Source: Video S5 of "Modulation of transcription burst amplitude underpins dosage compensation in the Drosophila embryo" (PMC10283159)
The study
The authors film transcription of four X chromosome genes in living male and female Drosophila embryos, and compare the sexes nucleus by nucleus to ask how X-linked transcription is adjusted.

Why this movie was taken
It is the representative male embryo for the gene mew (multiple edematous wings). One X-linked copy of mew carries 24 MS2 loops in its first intron. Maternally supplied MCP-GFP (green) binds the loops in nascent RNA, so a bright green spot in a nucleus is an active mew transcription site; its brightness is proportional to the number of transcribing RNA polymerases. His-RFP (magenta) marks nuclei. Single panel, dorsal view, maximum intensity projection of a confocal stack (50 planes, 0.7 µm apart), 40× objective, about 24 s per frame. The caption gives the period as nuclear cycle 14; the printed clock runs from 0 to about 1 h 0 min 40 s. Scale bar 30 µm.

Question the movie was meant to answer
When, where and how strongly is mew transcribed in the nuclei of a male embryo?

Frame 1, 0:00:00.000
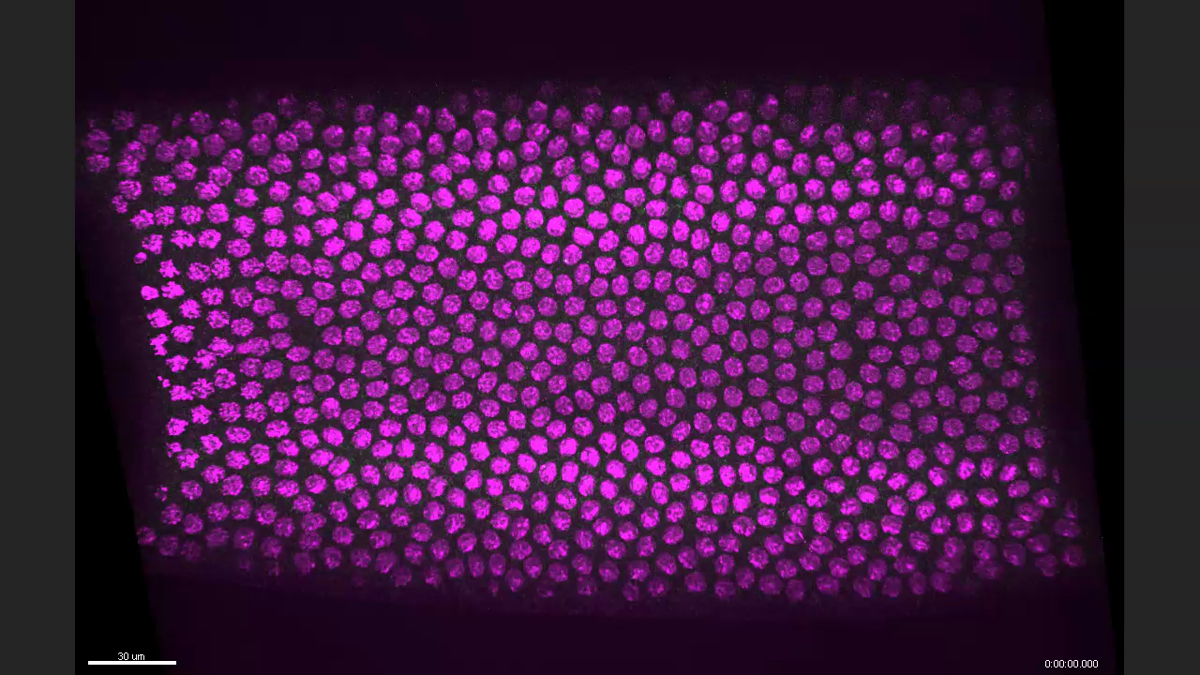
This is the dorsal surface of a male fly embryo that is still a syncytium, with hundreds of nuclei sharing one cytoplasm just beneath the plasma membrane. The nuclei divide rapidly and in waves, leaving little time to complete long transcripts. Nuclear cycle 14 is much longer: the embryo's own genome becomes broadly active and membranes enclose each nucleus. *mew* encodes an integrin α subunit. Polymerases that have passed the loops in its first intron carry nascent RNA that gathers MCP-GFP into a spot. A male has one X, so each nucleus should show at most one *mew* locus. In other work, the MSL complex raises X-linked output in males but is thought to act only from about the end of cycle 14, while some X-linked genes are already compensated earlier by an unknown route (PMC3035605); comparing these spots with female ones tests whether *mew* is adjusted this early.

At present *mew* is silent or below detection: the nuclei show no convincing MCP-GFP spots, only a faint haze that is probably unbound coat protein. The nuclei sit about 9 to 10 µm apart, too sparse for cycle 14, and at one end His-RFP shows lumpy, condensed chromatin, grading into smoother nuclei across the field. The embryo is therefore probably in late cycle 13, with a mitotic wave already under way from at least that end. Condensation would itself suppress transcription, so the lack of spots does not yet tell us where *mew* can be expressed.

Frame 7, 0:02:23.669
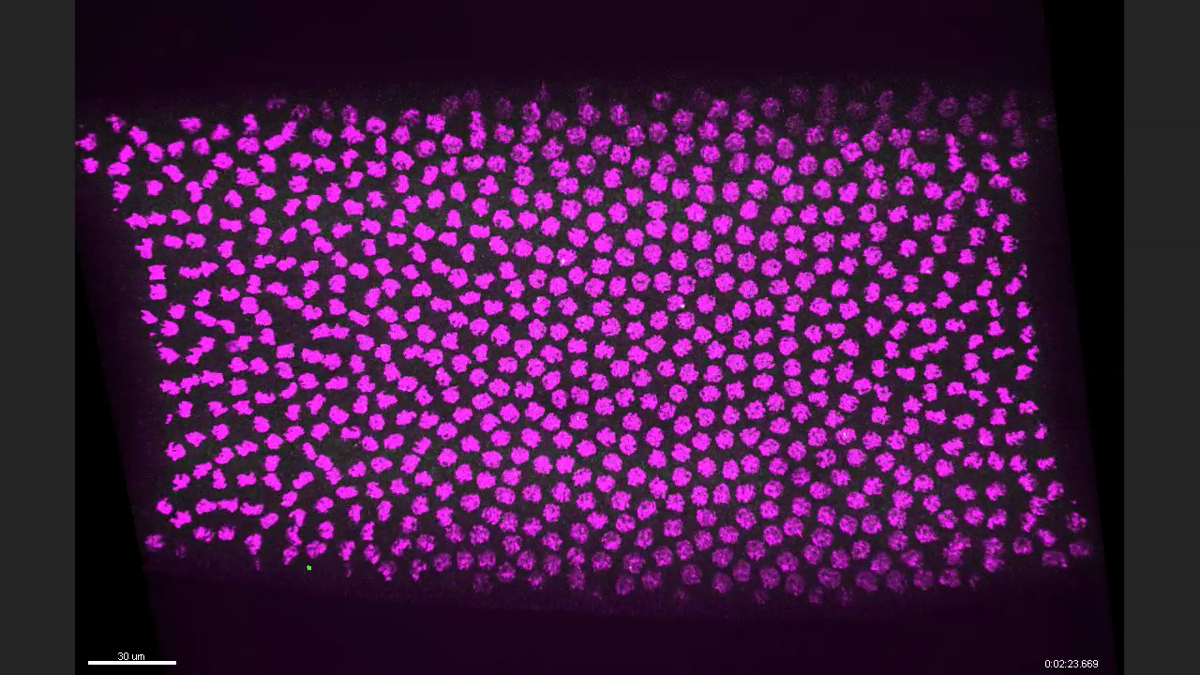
The syncytium is now carrying a mitotic wave inward from both ends, the opposite end condensing about a minute or more after the first. Behind each front, round nuclei with textured chromatin compact within a couple of minutes into dense clumps and bar-like plates, as in prometaphase and metaphase. Nuclei in the middle lag and still look like prophase. The leading front advanced roughly 80 to 100 µm in 2.4 minutes. No plates have clearly split, so anaphase has not visibly begun.

In other work, such waves arise from Cdk1 activity spreading through the shared cytoplasm, which probably explains the graded timing here.

Across this interval *mew* shows no consistent nuclear MCP-GFP spots. One bright speck at the flank, absent in the preceding frame and not clearly tied to a nucleus, is more likely a coat-protein particle than transcription. Mitotic chromatin generally blocks new initiation, so *mew* output can be judged only after the daughter nuclei re-form.

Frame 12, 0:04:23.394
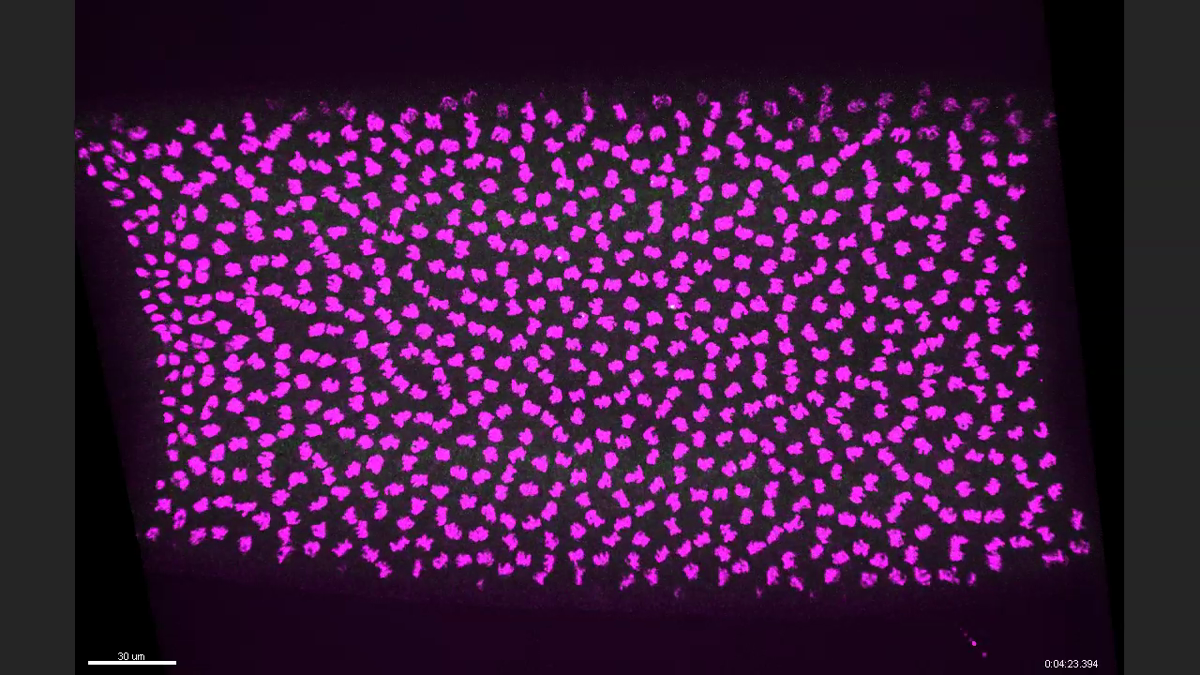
The syncytium has finished bringing its nuclei into metaphase and has begun to split them at one end. The lagging middle nuclei lost their rounded, textured form and compacted into plates by about 3:11 to 3:35, then changed little. At the end that condensed first, closely paired, narrower chromatin masses appear by 3:59 and by 4:23 occupy a band about 25 to 30 µm deep: sister chromatids have separated in anaphase. The opposite end still holds plates, matching its later condensation.

The pause at metaphase probably reflects chromosomes aligning before APC/C destroys cyclin B and securin; its activation apparently follows the earlier Cdk1 wave. The pairs lie side by side in the surface layer, so division should roughly double nuclear density, as expected on entering cycle 14.

*mew* remains undetected. The flank speck vanished within one frame, and the few faint specks persisting beside condensed chromosomes are too rare to represent a locus present in every nucleus; they are probably MCP-GFP aggregates.

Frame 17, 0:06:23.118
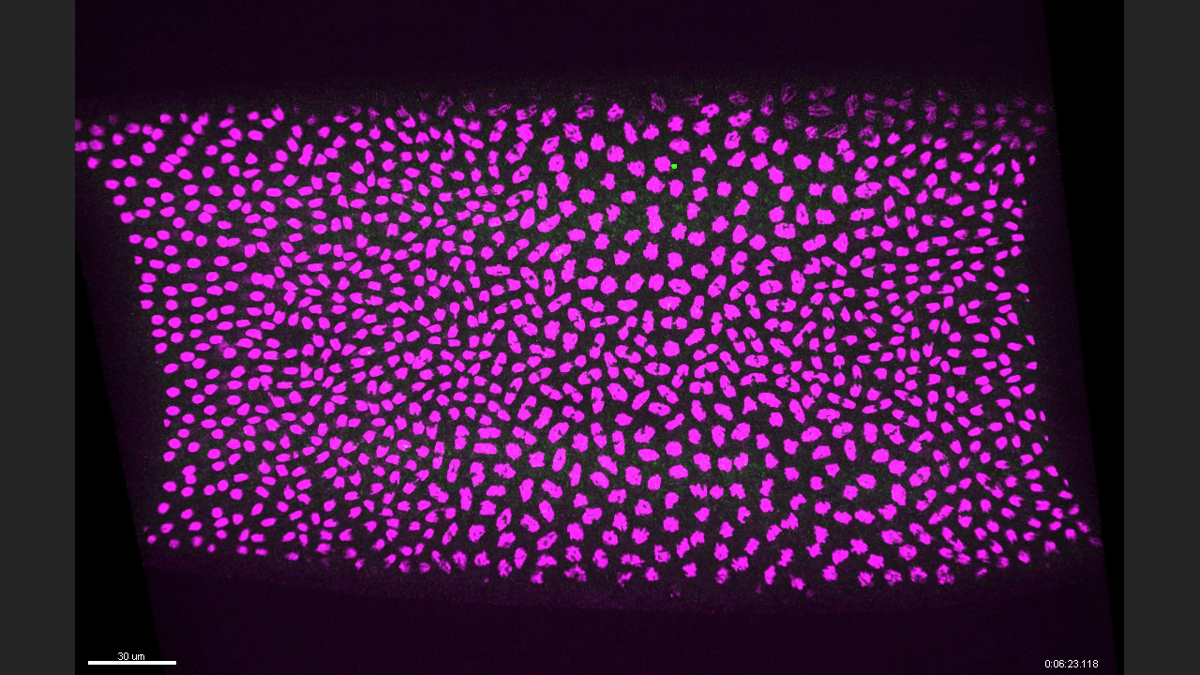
The syncytium is completing its split from both ends inward, turning cycle 13 chromosome sets into cycle 14 daughter nuclei. The first anaphase front moved from a band about 25 to 30 µm deep to roughly 140 µm, near 1 µm per second. The opposite end began separating its chromatids around 5:11, and by 6:23 the fronts have nearly met along the midline. There, elongated masses with central gaps mark early anaphase, while some nuclei toward the flanks still hold metaphase plates.

Mitotic exit thus repeats the spatial order of entry. In other work, APC/C-driven cyclin destruction follows the Cdk1 wave; that probably sets this timing, with separase then releasing the sisters. Behind the first front, daughters have become smooth, compact ovals, as in telophase, and are clearly more crowded than their parents.

*mew* is still undetected even in these oldest daughters, whose chromatin remains dense. Isolated bright MCP-GFP specks at 5:11 and 6:23 appear in single frames, so they are probably not transcription sites.

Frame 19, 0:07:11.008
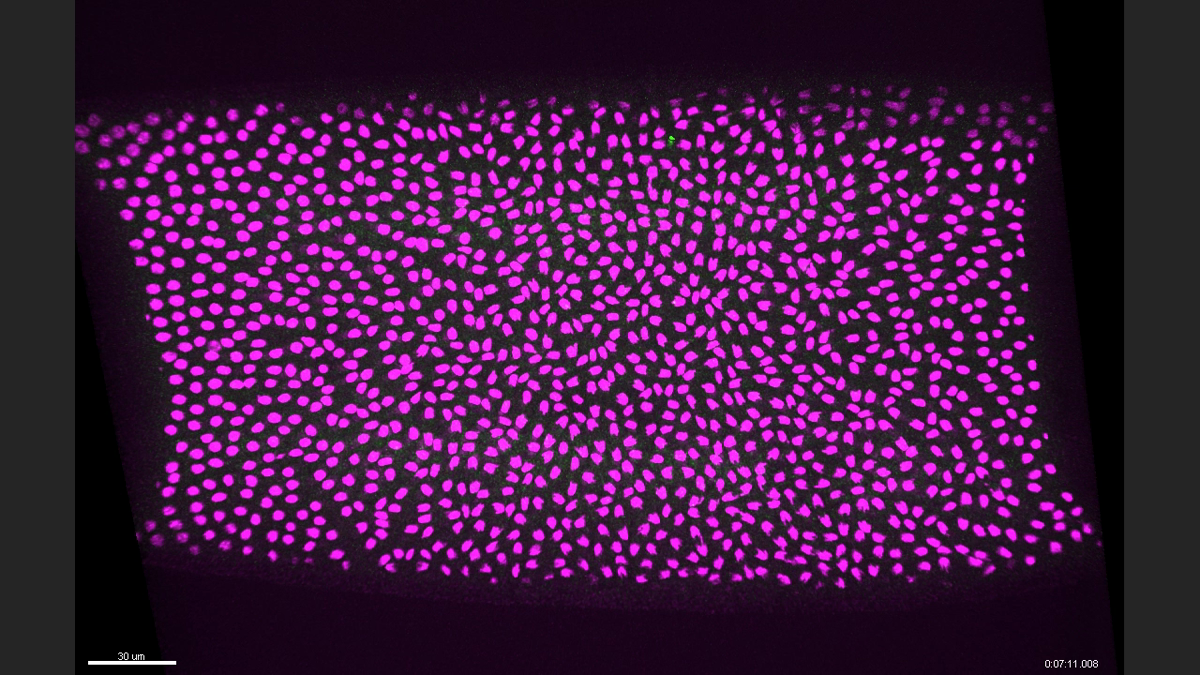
The embryo has now finished separating its chromatids across the whole visible surface, so every nucleus in view is the product of mitosis 13. The central plates that lagged at 6:23 were mostly split or splitting by 6:47, with a few flank nuclei last. By 7:11 they are distinct daughter masses, many with ragged, two-pronged edges: probably long chromosome arms trailing the centromeres that spindle fibres pull poleward, as in late anaphase. Toward both ends, the older daughters are smoother and rounder, consistent with telophase and probably with nuclear envelopes re-forming. There they sit about 7 µm apart, as expected if density doubled from the 9 to 10 µm spacing of cycle 13.

Anaphase took nearly 3 minutes to cross the field, so nuclei enter cycle 14 with different starting times, which must be considered when comparing *mew* onset between places.

*mew* is still undetected, even in the oldest daughters. One faint MCP-GFP speck near the flank is probably not transcription.

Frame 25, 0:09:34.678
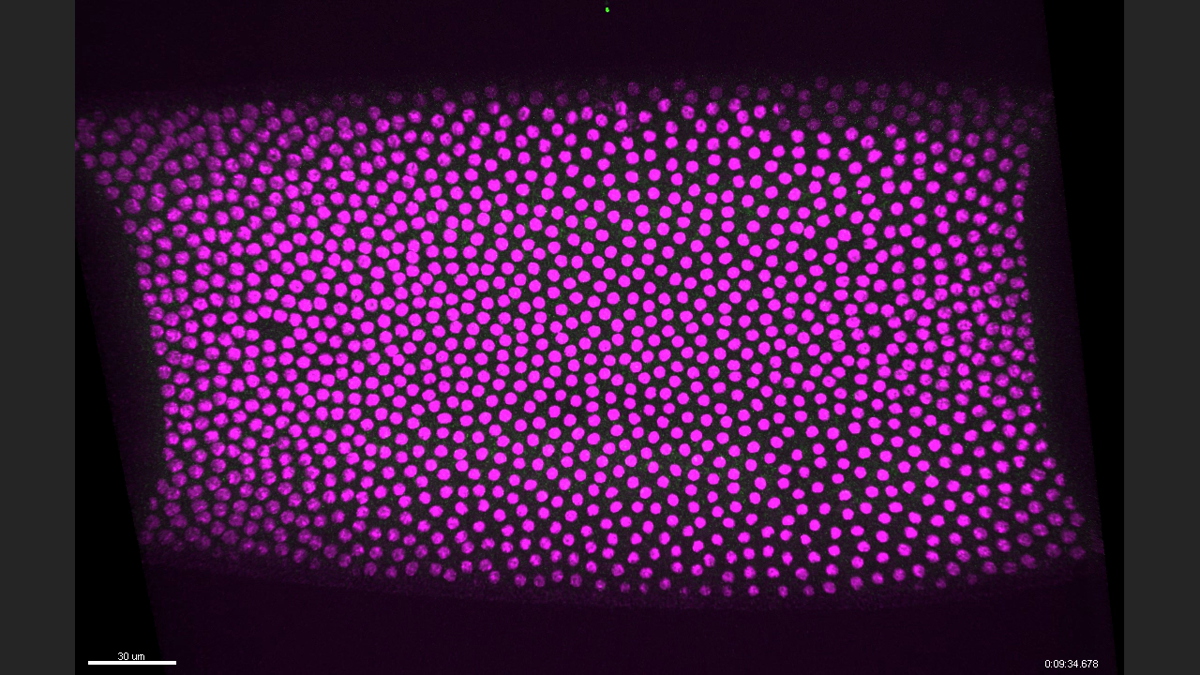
The embryo is rebuilding interphase nuclei, and cycle 14 is now under way across the surface. In the middle, the ragged anaphase masses still visible at about 7:35 rounded into smooth ovals by about 8:23 and into discs by 9:10. Swelling followed, with many nuclei reaching roughly 4 to 5 µm across. This probably reflects nuclear envelopes closing and importing protein while chromatin loosens. Decondensation repeats the mitotic order: nuclei at the first end now show dimmer, grainy His-RFP, and those at the opposite end are starting to, while central nuclei remain compact and uniform.

The whole nuclear sheet also moves. After anaphase the daughters stream outward toward both ends at up to about 5 µm per minute, travelling roughly 3 to 9 µm. Nuclei near the first-dividing end turn back inward from about 8:45, while those at the opposite end only come to rest at 9:34. This swing therefore also follows mitotic order; it is probably driven by cortical actin and cytoplasmic flow as the spindles disassemble, which are not labelled. Meanwhile the daughters even out into a more regular lattice, probably through microtubule asters pushing neighbours apart.

*mew* remains undetected even in the most decondensed nuclei. The bright MCP-GFP speck lies outside the embryo, so it is not transcription.

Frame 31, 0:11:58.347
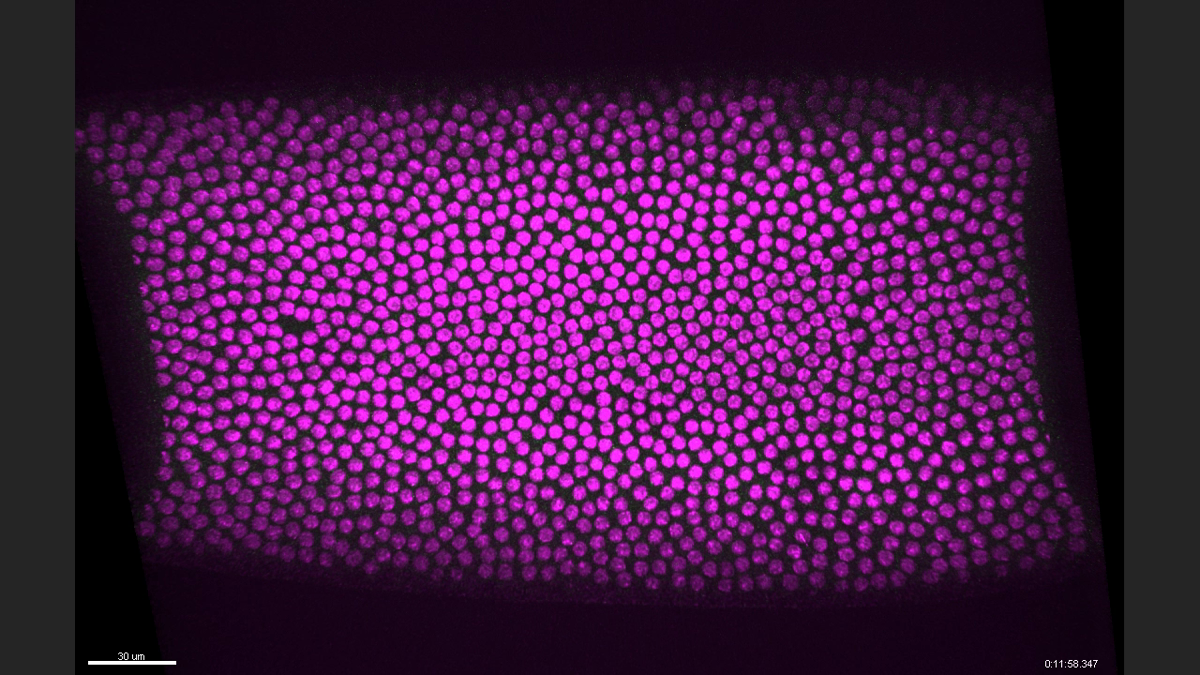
The syncytium is moving its cycle 14 nuclei into early interphase. Most widen to about 5 to 6 µm, probably as they import protein, while their spacing stays near 7 µm, so the cytoplasmic gaps narrow. Spreading the same chromatin through a larger volume probably explains why His-RFP becomes dimmer and mottled. This texture advances inward from both ends, and from about 10:46 also appears in a patch within the middle. Decondensation therefore only broadly follows mitotic order, while many other central nuclei remain uniformly bright.

The outward swing has reversed on both sides: nuclei in each half slide roughly 6 to 8 µm back toward the middle, where nuclei hardly move, then come to rest by about 11:40. The sheet thus recoils along the long axis instead of drifting as a whole. In other work, cortical contractility and cytoplasmic flow move nuclei after mitosis, probably here too.

*mew* is still undetected: no recurring MCP-GFP spots appear, even in nuclei more than 7 minutes past anaphase. Condensation alone is becoming a weaker explanation for its silence; *mew* may still lack activator input, or its early output may be below detection.

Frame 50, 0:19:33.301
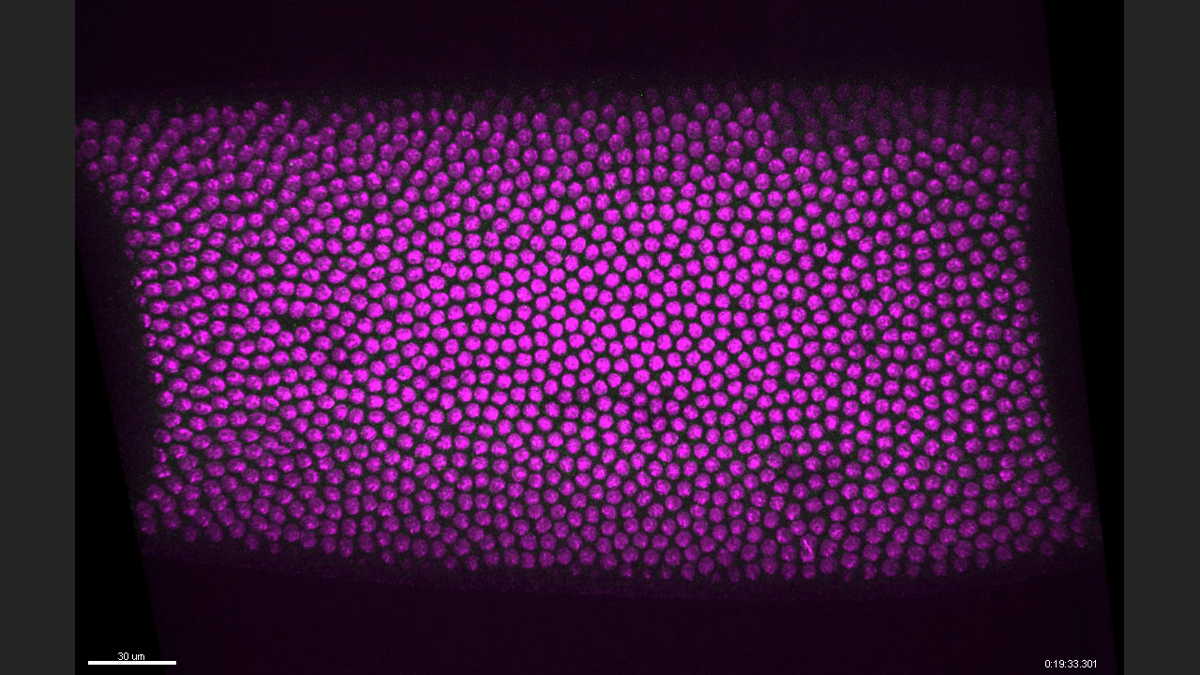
The embryo is settling into the long interphase of cycle 14. No nuclei divide. Instead, the sheet relaxes slightly outward and the nuclei even out into a more regular, nearly hexagonal lattice, still about 7 µm apart, and the nucleus-free gap near the first end narrows gradually. In other work, microtubule and actin networks order nuclei in this way before membranes enclose them, probably here too, although no membrane is labelled.

Chromatin loosening has reached the middle. By about 17 to 19 minutes, most central nuclei that had looked uniformly bright show grainy His-RFP with brighter clumps, probably heterochromatin separating from looser euchromatin. Near the first end, many nuclei look oval, which could be early apical-basal lengthening seen obliquely on the curved surface. One thin His-RFP streak near a flank is probably an isolated abnormal nucleus.

*mew* stays silent until about 18 minutes. Between then and 19:33 some ten nuclei among more than 1,200 gain a faint MCP-GFP point, and a few points recur in the same nucleus in successive frames, so the first loci may be starting about 12 minutes after the last anaphases. For all the others, interphase chromatin is now widespread, so missing activator input or output below detection explains the silence better than mitotic condensation does.

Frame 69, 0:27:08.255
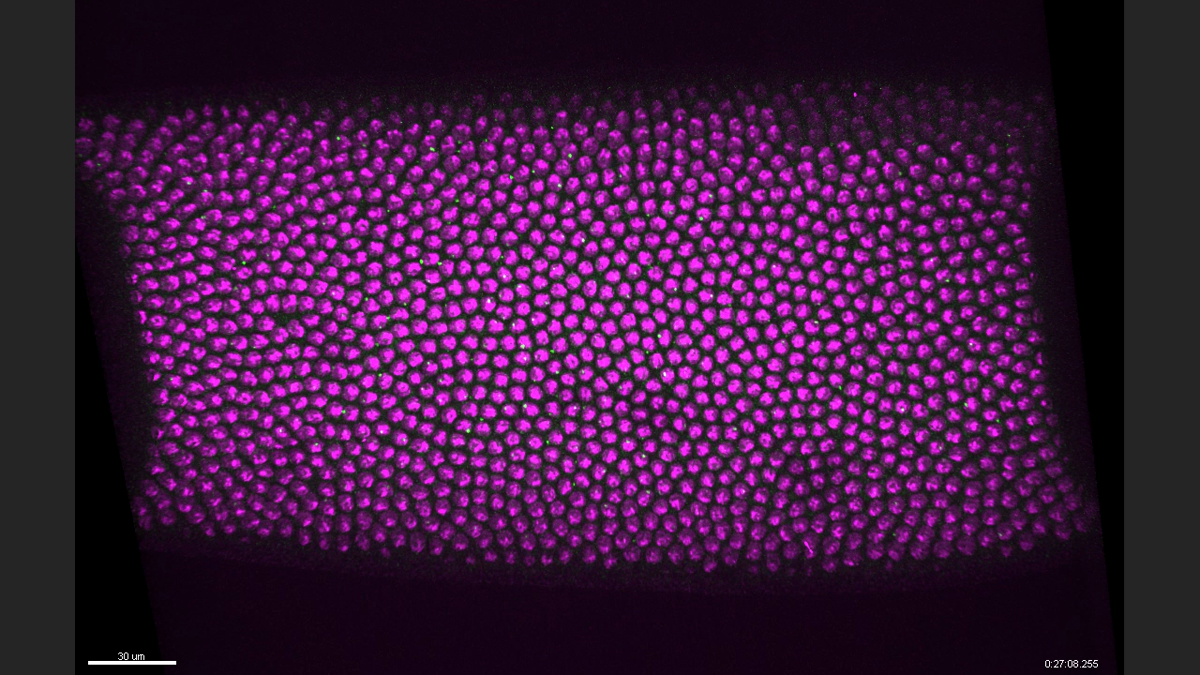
The embryo is switching on *mew*. The first lasting sites trace back to about 19 to 21 minutes; several dozen nuclei carry a faint MCP-GFP point by 22:20, more than 100 by 24:44, and roughly a fifth of all nuclei by 27:08. Many spots stay with the same nuclei for minutes, so these are transcription sites, not passing coat-protein particles.

Activation is patchy: spots mark only a minority of nuclei, generally one each, as expected for one tagged locus, and active nuclei sit among silent neighbours. They are densest in the middle and the half toward the first end, where about a third of nuclei are active, and sparse at the two extreme ends and along one flank. The oldest nuclei at the extreme end do not lead, so mitotic age alone does not set onset, although weaker detection on the curved edges may contribute. First onset comes about 12 to 14 minutes after the last anaphases and then spreads over several minutes, probably because activators must accumulate and each locus initiates stochastically; weaker sites may remain undetected.

His-RFP also draws into brighter, irregular clumps within dimmer nuclei, probably heterochromatin coalescing. MCP-GFP spots often lie beside these clumps, which would fit *mew* in open euchromatin, although projection blurs depth.

